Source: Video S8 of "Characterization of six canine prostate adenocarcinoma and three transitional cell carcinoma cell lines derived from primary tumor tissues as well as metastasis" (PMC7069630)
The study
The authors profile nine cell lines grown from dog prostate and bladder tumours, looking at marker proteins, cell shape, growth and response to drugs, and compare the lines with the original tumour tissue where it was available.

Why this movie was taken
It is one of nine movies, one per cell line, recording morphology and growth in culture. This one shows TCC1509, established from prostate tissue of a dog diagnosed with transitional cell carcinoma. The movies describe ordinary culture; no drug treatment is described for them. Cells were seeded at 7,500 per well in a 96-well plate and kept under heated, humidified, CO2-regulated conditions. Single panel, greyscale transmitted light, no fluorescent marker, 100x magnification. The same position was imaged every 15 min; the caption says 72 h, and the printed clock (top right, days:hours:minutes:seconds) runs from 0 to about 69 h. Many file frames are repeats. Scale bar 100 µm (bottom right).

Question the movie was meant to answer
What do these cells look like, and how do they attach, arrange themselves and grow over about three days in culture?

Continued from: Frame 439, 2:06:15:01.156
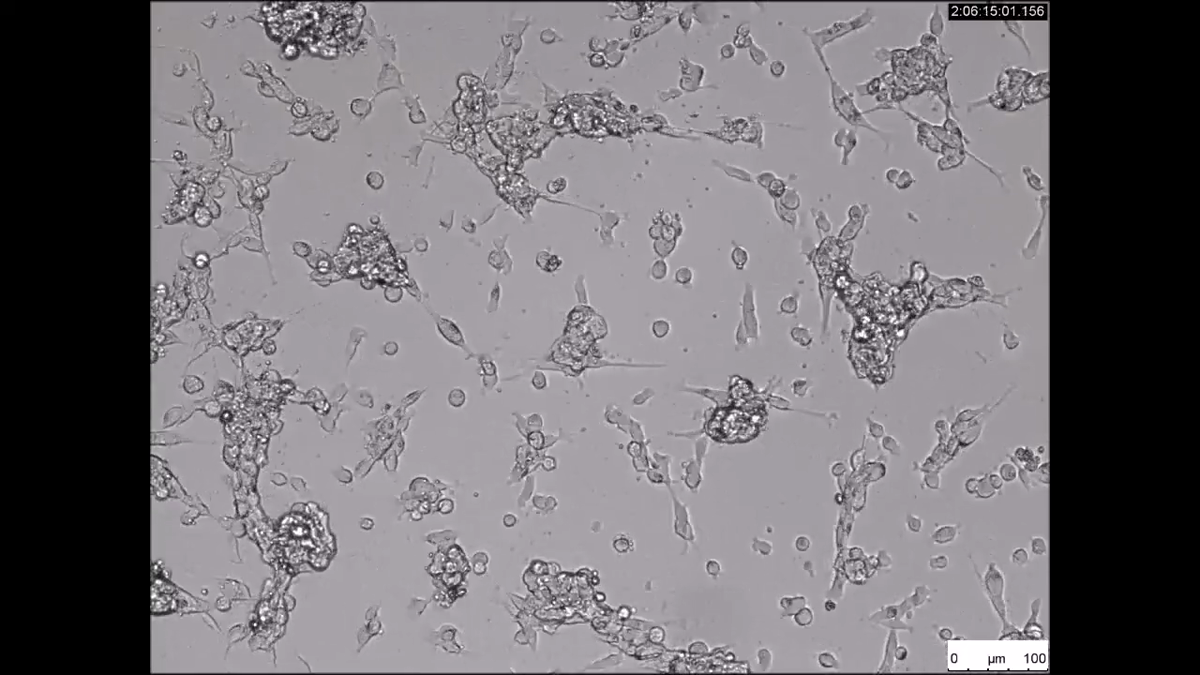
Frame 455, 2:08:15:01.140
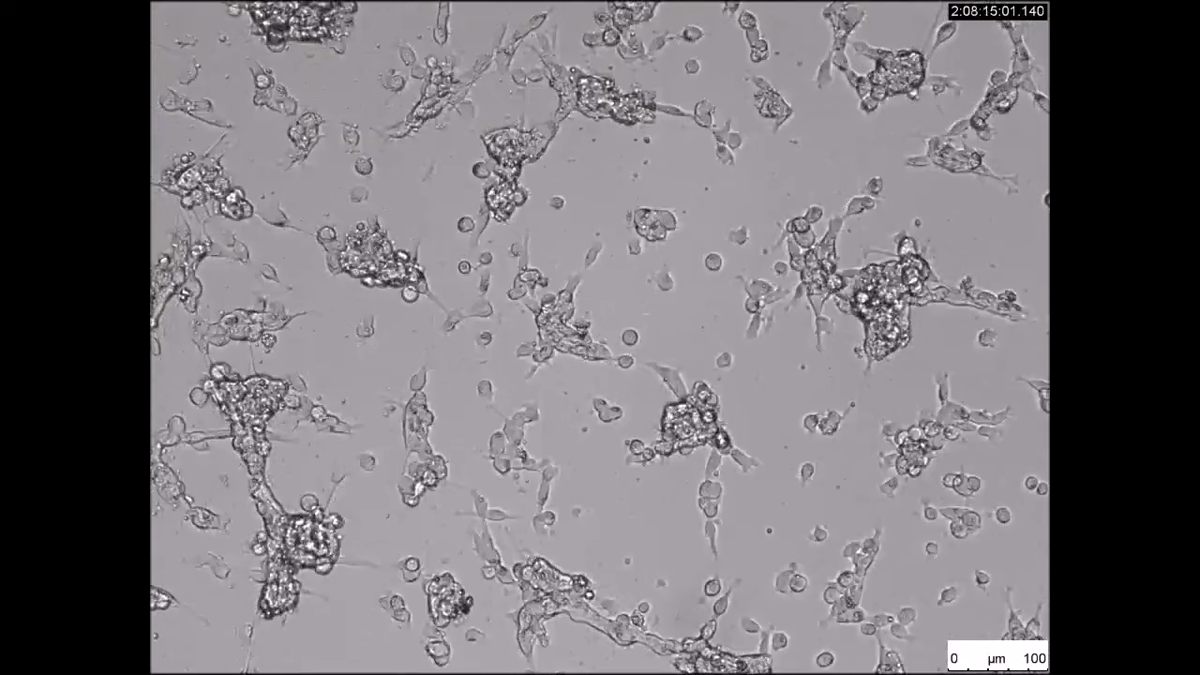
TCC1509 cells now assemble from singles into a multicellular chain and then a cluster, showing that small groups can form afresh as well as by fusion. Beside the right-hand mound, scattered round and spindle cells link end to end by 2:07:15 into a curved chain that reaches the mound's trailing process. The chain loses that contact by 2:07:30, then gathers into a small cluster by 2:08:15. Adhesion at process tips followed by shortening would explain this, although crawling could contribute. A nearby trio touches the mound's upper arm and is drawn into it, while the mound itself persists.

The mid-field spheroid drops its long processes by 2:07:15, shifts roughly 50 µm, and ends with new spindle cells and a file attached below. The grip it regained is therefore continually rebuilt. At the upper left, the branched mass sheds a loose spindle group and tightens into nodes joined by a narrow link, whereas the mid-field triangular group loosens. The lower-left column and mound stay joined. No division can be traced.

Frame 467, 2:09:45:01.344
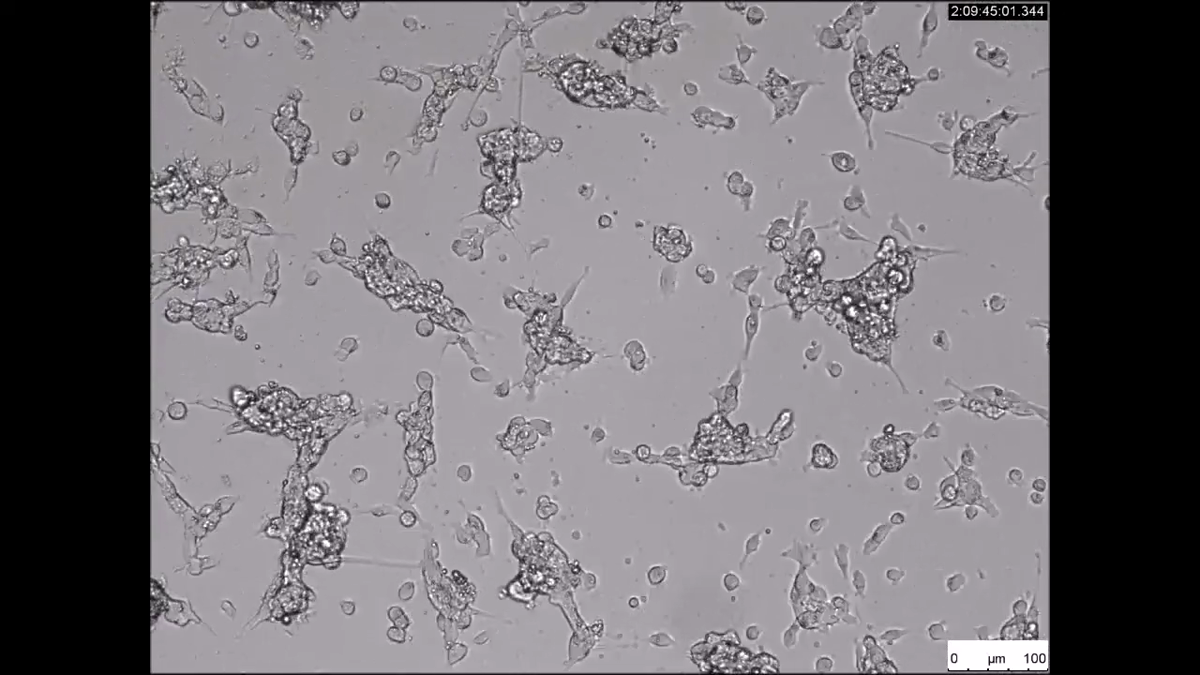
TCC1509 groups now split and regroup together: bridges fail while local clusters tighten. On the right, the small cluster newly assembled from the chain does not compact; its cells stretch out again into a spindle file, which by 2:09:45 runs from beside the right-hand mound to the mid-field spheroid. A separate handful of loose cells below the mound closes into a near-spheroid by about 2:08:30, so even very small fresh groups can show the contraction seen in large mounds. Two upper-right groups merge, and the lower-left column draws its side arm into its upper mass. In the lower mid-field, by contrast, the cell bridge breaks by about 2:09:15, leaving two compact mounds apart.

Links can also thin without pulling groups together. The narrow join between the upper-left nodes is lost, and a fine thread about 100 µm long appears above the lower node. Another from the lower-left mound lengthens toward a neighbouring cluster. They are probably retraction fibres or drawn-out processes, though nothing here shows their contents.

The mid-field spheroid loses its lower file, briefly links leftward, then spreads side arms and receives the spindle file, again renewing its grip. Net growth remains unresolved.

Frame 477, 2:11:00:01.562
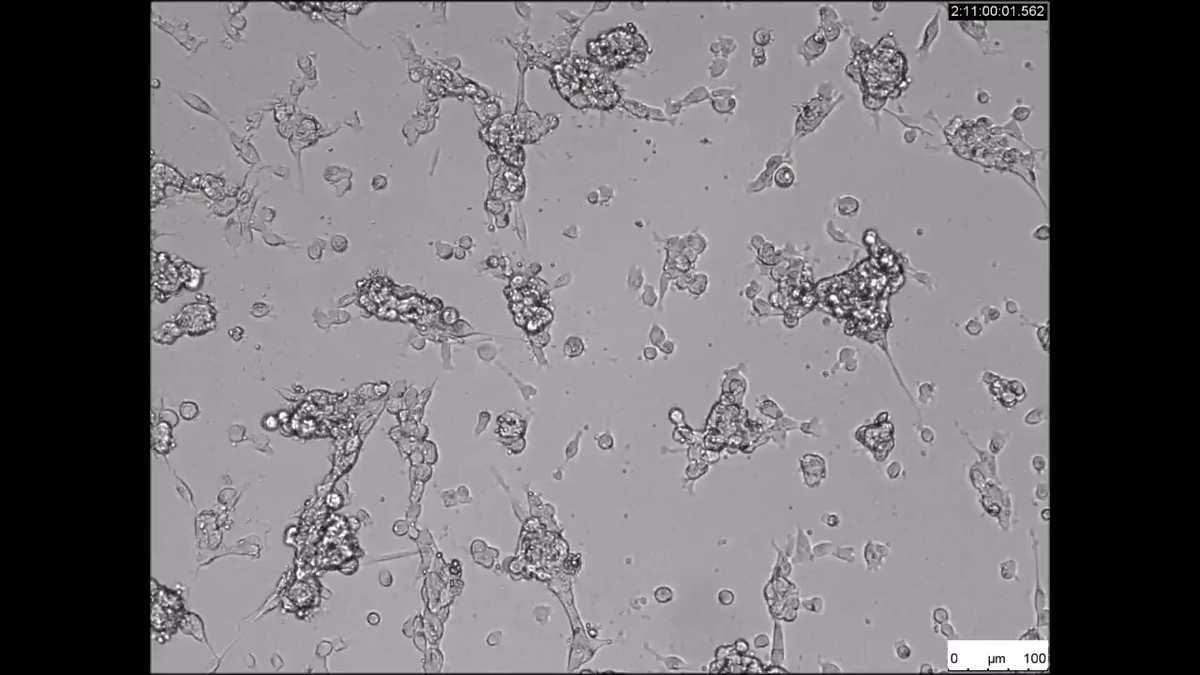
TCC1509 groups are rejoining across gaps that had opened, while links elsewhere fail. Beside the lower-left column, a file of cells lengthens and meets the group below by about 2:10:45, making a strand about 280 µm long to the edge of the field; at 2:11:00 its upper end also reaches the column's upper mass. Cells probably crawl end to end and adhere where their processes meet. The mound's fine thread still spans towards this strand.

The separated upper-left masses are reconnected by 2:11:00, and a broader arm now stands where the fine thread was. That softens my last note: a thin link can precede rejoining, perhaps by guiding cells, though a causal role is unproven. Two groups at the top also come together.

The mid-field mound instead loses its chain towards the right-hand mound by about 2:10:30 and pulls in as a short-armed star. The triangular group compacts while a small spheroid loosens and extends a process, so contraction and re-spreading remain local and unsynchronised. Net growth is still unresolved.

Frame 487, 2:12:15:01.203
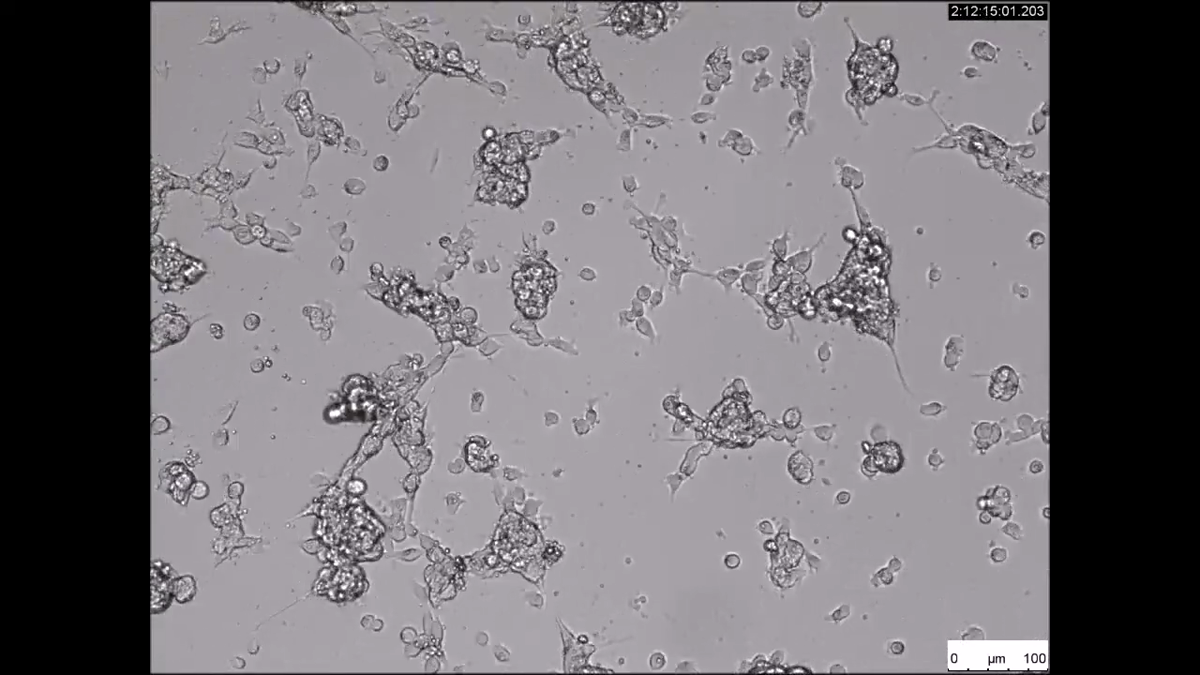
TCC1509 groups exchange partners over this interval, breaking some links as new ones form. The upper-left rejoining reported last time proves brief: by 2:11:30 the column has left both neighbouring groups, and it then tightens into a two-lobed mound. That weakens the idea that thin links guide lasting fusion.

The long lower-left strand thins to one or two cells near its lower end at 2:11:30 and opens a gap by 2:11:45. Its upper cells draw in beside the column's upper mass, which compacts, though one thin cell still stretches down to the lower group at 2:12:15. Meanwhile a tapered process extends away from the upper mass, thickens into a cell strand and reaches the mid-left group by 2:12:15. The lower cells instead join the lower mid-field mound sideways, and that mound's long tail is gone by the end. Cells under tension probably yield at their thinnest junctions, and the freed cells crawl and adhere to the nearest partner.

On the right, a loose group elongates and links to the large mound through a spindle file. Contact formation and loss therefore remain roughly balanced; net growth is still unresolved.

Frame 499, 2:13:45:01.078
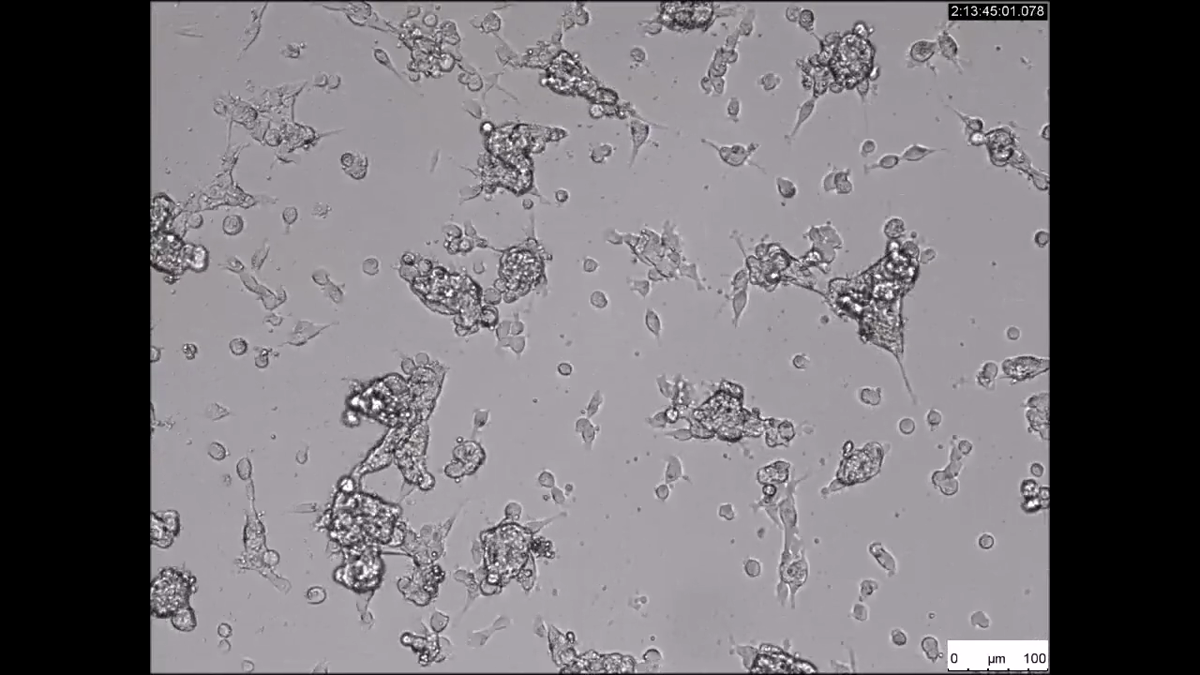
TCC1509 cells are pulling in their outer arms while keeping a few central joins. The strand that had just reached the mid-left group fails by about 2:13:15, so that contact lasted only about an hour. The column's upper mass first spreads cells at the torn end, then draws them in. Its descending side arm, stretched almost to the neighbouring group at the start, has shortened to a blunt lobe by 2:12:45, yet the link to the lower mound persists. Unequal junction or anchorage strength under actomyosin tension probably decides which links survive. Once freed, the mid-left group rounds up and comes to lie almost against the adjacent spheroid.

On the right, the file to the loose group breaks by about 2:12:45; that group flattens as a separate patch, and the mound's left lobe is left on a narrow neck. Below, a compact group extends into a spindle column roughly 150 µm long, and a nearby spheroid loosens, so re-spreading continues alongside contraction. Net growth remains unresolved.

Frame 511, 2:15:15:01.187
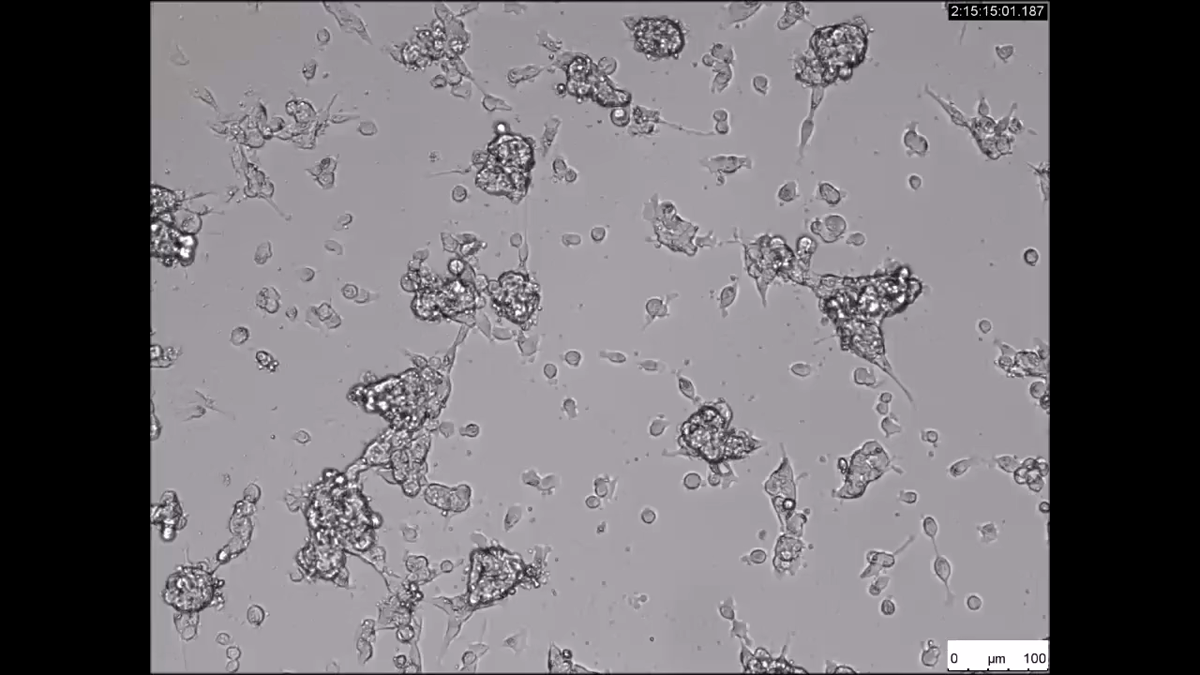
TCC1509 groups around the lower-left column are rejoining, so the contact lost in the last interval was interrupted rather than abandoned. A tapered process grows from the column's upper mass, reaches the mid-left group by about 2:14:45 and still holds at 2:15:15. Re-extension towards the same partner suggests that proximity, or perhaps leftover fibres or matrix, favours re-encounter, though no guidance is shown. The small spheroid beside the side arm reaches its tip by about 2:14:30, then flattens and stays attached. Meanwhile the mid-left group and its neighbouring spheroid touch but keep separate outlines, so adhesion need not lead quickly to fusion.

On the right, the mound's narrow neck shortens and thickens, bringing its left lobe back in; traction or cells crawling through the link could do this. The mid-field mound loses the cells on its left side, extends a process on the opposite side, then draws in compactly by 2:15:15, another rapid cycle of gripping and contraction. Net growth remains unresolved.

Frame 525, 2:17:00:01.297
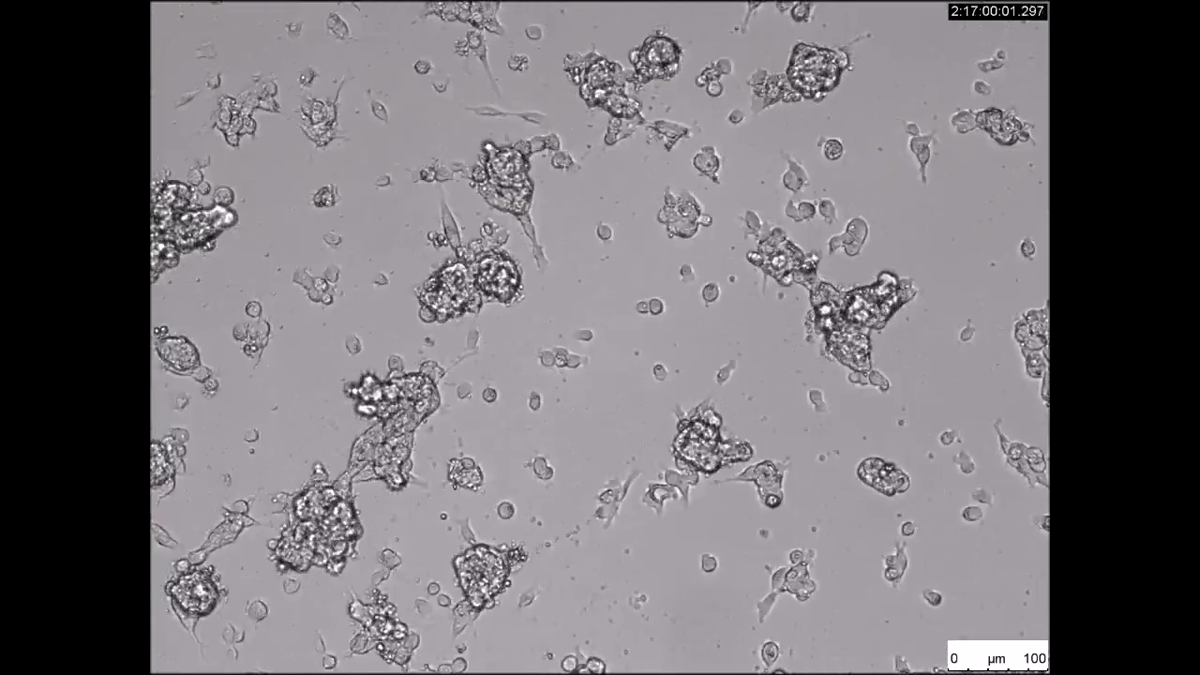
TCC1509 groups are tightening into fewer, rounder masses as they pull in or lose their outlying arms. The lower-left mound's process to the strand below is gone by about 2:16:45; its two lobes then form one rounded mass, and the strand draws together into a separate cluster. On the right, the large mound's trailing process shortens into blunt cells at its base, while a loose neighbouring patch becomes a smooth-edged small aggregate. Contraction after loss of anchorage probably explains these parallel changes, although cells crawling inward would look similar.

The column's renewed link to the mid-left group fails by about 2:16:00, again after roughly an hour. The small cluster at its side arm also parts by 2:15:30 and compacts, so my last note overstated that attachment. Freed from the link, the mid-left group presses against its spheroid as a two-lobed mound, its boundary still visible.

Re-spreading persists: the mound above extends a long process by 2:16:45. Net growth remains unresolved.

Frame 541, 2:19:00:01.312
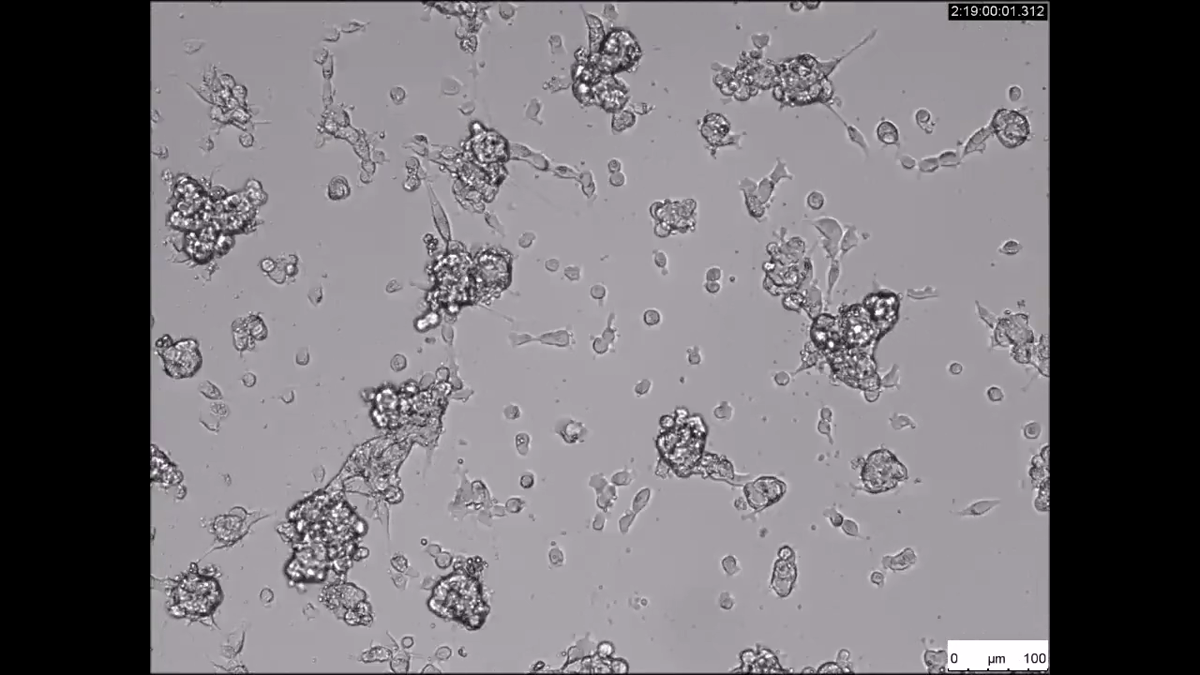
TCC1509 groups swing back towards outreach after the last round of compaction, sending out files of cells and re-spreading while a few mounds still fuse. The small cluster beside the lower-left column elongates by 2:17:30 and flattens into a loose patch by 2:19:00. The upper-right group rounds into a spheroid, then gains a curved spindle-cell file after 2:18:30, so a compact aggregate can quickly regain grip. The mid-field mound extends an arm that meets a small rounded cluster by 2:19:00. Renewed integrin adhesion and protrusion would explain these changes, as would nearby single cells joining the tips.

The two top groups instead close into one mound by about 2:18:15. The spindle group at lower left briefly links the small spheroid to the large mound, loses both by 2:18:15, contracts, then re-spreads between them. A new cell file again approaches the mid-left group from the column, favouring repeated encounter without proving guidance. Net growth remains unresolved.

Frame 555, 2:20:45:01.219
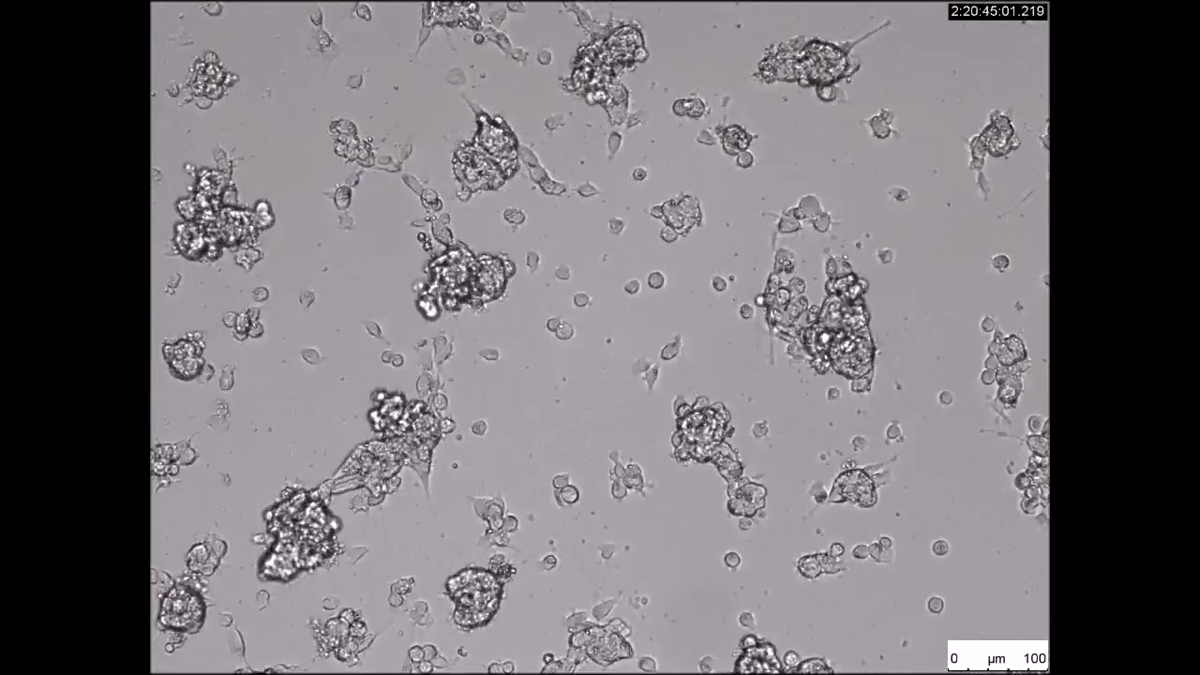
TCC1509 groups keep some load-bearing joins while losing weaker outlying contacts. The lower-left mound moves roughly 30 µm away from the column, yet elongated cells drawn into parallel strands still join them, which suggests tension borne by strong junctions. The small cluster beneath the mound parts by about 2:19:30. The spindle group stretched towards the mound rounds up instead and ends against the small spheroid.

Elsewhere contraction dominates locally: the two lobes of the top-right group close into one elongated mound by about 2:19:45, and the spheroid to its right loses most of its curved file. Above the large right-hand mound, free spindle cells line up into a file attached to a small aggregate beyond by 2:19:45. The file meets the mound's left lobe by 2:20:00 and breaks up by 2:20:15, while that lobe loosens into distinct round cells. Such a bridge can thus be assembled from free cells rather than sent out by the mound. The mid-field arm holds its small cluster throughout.

At nearly 69 h these cells still form mobile, remodelling aggregates among many rounded singles and bare substrate, not an epithelial sheet. Net growth over this interval remains unresolved.

